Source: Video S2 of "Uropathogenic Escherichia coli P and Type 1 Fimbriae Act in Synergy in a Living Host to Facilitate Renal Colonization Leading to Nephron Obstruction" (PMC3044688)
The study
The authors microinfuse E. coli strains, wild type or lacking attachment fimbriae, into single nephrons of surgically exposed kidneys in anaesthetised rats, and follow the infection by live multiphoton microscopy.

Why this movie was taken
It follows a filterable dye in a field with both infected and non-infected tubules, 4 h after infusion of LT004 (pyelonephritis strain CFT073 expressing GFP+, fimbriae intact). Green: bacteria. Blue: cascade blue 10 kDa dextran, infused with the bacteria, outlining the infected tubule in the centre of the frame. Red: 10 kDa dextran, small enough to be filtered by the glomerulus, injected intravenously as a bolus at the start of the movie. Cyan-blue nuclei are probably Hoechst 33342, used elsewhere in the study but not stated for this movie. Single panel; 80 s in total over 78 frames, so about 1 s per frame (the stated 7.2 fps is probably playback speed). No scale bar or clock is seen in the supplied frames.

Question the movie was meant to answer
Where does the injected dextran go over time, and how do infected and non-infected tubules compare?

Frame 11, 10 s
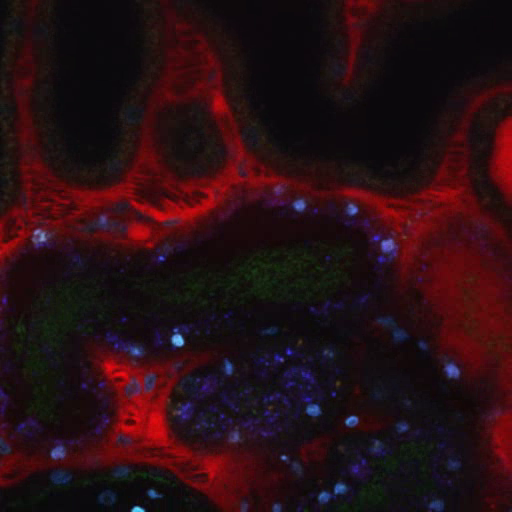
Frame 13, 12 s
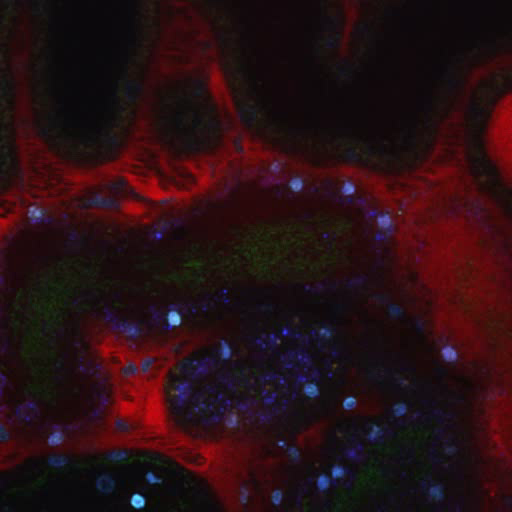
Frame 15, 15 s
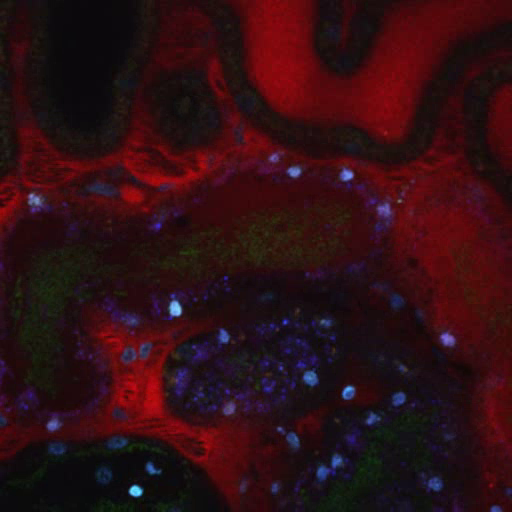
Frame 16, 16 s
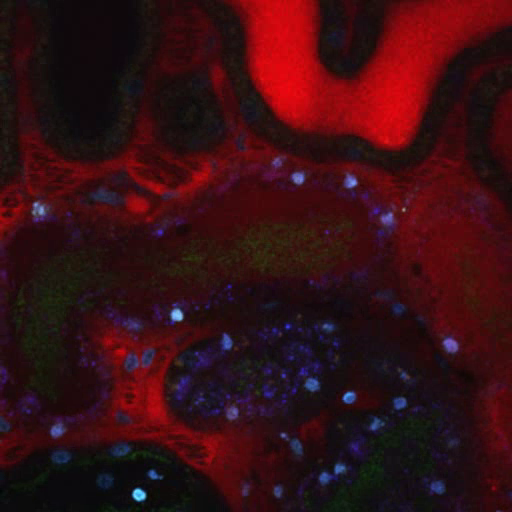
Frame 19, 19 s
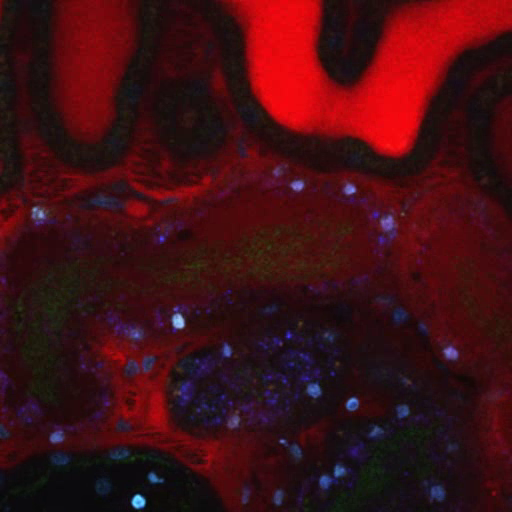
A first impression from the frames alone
The earliest luminal filling in an infected tubule may be plasma leaking across its wall rather than filtrate. Seen: dextran appears in this colonised loop from about 7-8 s, before any large open lumen. By 10 s it forms a continuous haze that is strongest at the end touching the bright capillaries, with no dark epithelial band between vessel and lumen. The right-edge lumen fills over the same seconds behind a clearly dark wall. The loop peaks at about 11-12 s and then dims, following the plasma first pass more closely than the tall, later pulses in the upper tubules. Inference: dye may enter transmurally where the epithelium is damaged. The notes read this loop as filtered flow and used its hand-over to the central lumen to favour through-flow. If it is a leak, that evidence weakens. An early proximal segment close to its glomerulus is the main alternative.

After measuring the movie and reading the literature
Early dye in infected loop is likely filtrate
In one bacteria-filled kidney tubule loop the injected dye appeared in the lumen about two and a half seconds after the nearby capillaries, at about the same time as in a neighbouring tubule without visible bacteria, so it probably arrived as normal filtrate and did not leak through the wall.

First, what could not be tested: the upstream end of this loop is off-frame, no large dextran was co-injected in this movie, and there is no depth series. So the source of the dye is inferred from timing and geometry, in one loop of one animal.

A proximal tubule can receive an injected dye as filtrate, after a short transit from its glomerulus, or through a broken wall. The first reader suspected the second route for the bacteria-filled loop at the right of Video S2.

The early filling is real. The lumen reaches half-maximum at frames 8.7-9.8, against 15.2 in the upper U-shaped tubule. The two signs of a leak are not there at onset. A dim wall separates vessel from lumen on 9 of 9 normals at frames 10-12, and on 6 of 9 at 13-14. During frames 7-9 the lumen is brightest on its right side, not at the capillary end.

Timing weighs most. In 27 of 28 lumen blocks the dye trails all three vessel references by at least 1.5 frames, median about 2.7. A neighbouring lumen without visible bacteria trails by 3.0-3.5. The wall strip touching the vessel does not trail, so the test can recognise direct entry. An early peak and quick dimming are what a short path from a glomerulus would give.

Some measurements point the other way. One block has a shorter delay (0.5-1.5), and at least one fits zero delay well (R2 0.974). The brightness gradient reverses toward the vessels by frame 13. An unidentified bright structure at the lower right fills before the loop. I put filtrate as the main source at about 82%, with some added leak possible.

The wall does take up dye. Beside vessels it fills from the basal side, as the authors report and as 3 of 3 central lines show. Where no vessel is visible, lumen precedes wall on 5 of 5 loop lines and lumen precedes mid-wall on 7 of 7 central lines, while 5 of 5 healthy lines stay dark. These lines are adjacent, and the outer-edge order is mixed, so a lumen-side route is only a lead (25%).

The paper plots a central infected and a healthy tubule, not this loop. Its 500 kDa images show no obvious red lumen at 2-6 h but a faint one at 8 h, blamed on the glomerulus. Video S3 cannot decide, since capillary flow is reported shut down. Following filtered dye along a tubule is established. The loop's filling remains compatible with through-flow.

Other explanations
A. Leak from the imaged capillaries as the main luminal source: about 7%. For: immediate brightening of the vessel-side wall; deeper vessel signal in this wall (48-66 counts at 24-32 px, f9) than in a healthy wall (2-6); the late gradient; 1 of 28 short-delay blocks. Against: delay in 27 of 28 blocks, trough on 9 of 9 normals.
B. Leak from off-frame or out-of-plane vessels at the right: about 7%. For: a bright structure at (503,452) reaches half-maximum at f7.6, before the loop, with a delay of only 1.0-1.25; it may be upstream lumen, leaky wall or vessel, unresolved. Against: loop delay close to that of the lumen without bacteria.
C. Focus shift or glare: about 4%. Against: green steady, onset before the big drift, loop rising while vessels fall.
A minor leak added to filtrate is not excluded.

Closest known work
PMC3044688 (opened) is nearest: same movie; filtration reduced but present at 4 h, plus basolateral leak into epithelium. Left as new: only the timing, wall and gradient measurements for this loop.
PMC8210690 (opened): filtered dye tracked along the proximal tubule to measure single-nephron filtration; same axial-transit idea, but healthy mice and Lucifer Yellow.
PMC8988037 (opened): review; small dextrans are freely filtered, and 10 kDa dextran is endocytosed into discrete vesicles. No infection test in the passages read.
PMC10117878 (opened): tubule-on-chip follow-up on adhesion under flow; no dye-leak test in the passages read.
PMC6914670 (abstract opening only): hemolysin kidney injury by another route.

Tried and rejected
Tested and dropped as explanations: saturation and repeated frames; in-plane drift; focus jump (green steady); zero-delay filling from three vessel groups. 'Lumen brighter than nearest plasma' was not used, because other vessels are brighter and depth attenuation is unknown. Narrowed after re-check: 'inside-out' wall filling now covers lumen to mid-wall only on the central tubule, because outer-edge order is mixed. The central lumen fits delay 4.5-5.5 with long smear (tau 16): downstream flow is possible, but leak there is not excluded. Eight searches found no report of luminal filling by leak in infected nephrons; only open titles and abstracts were searched.

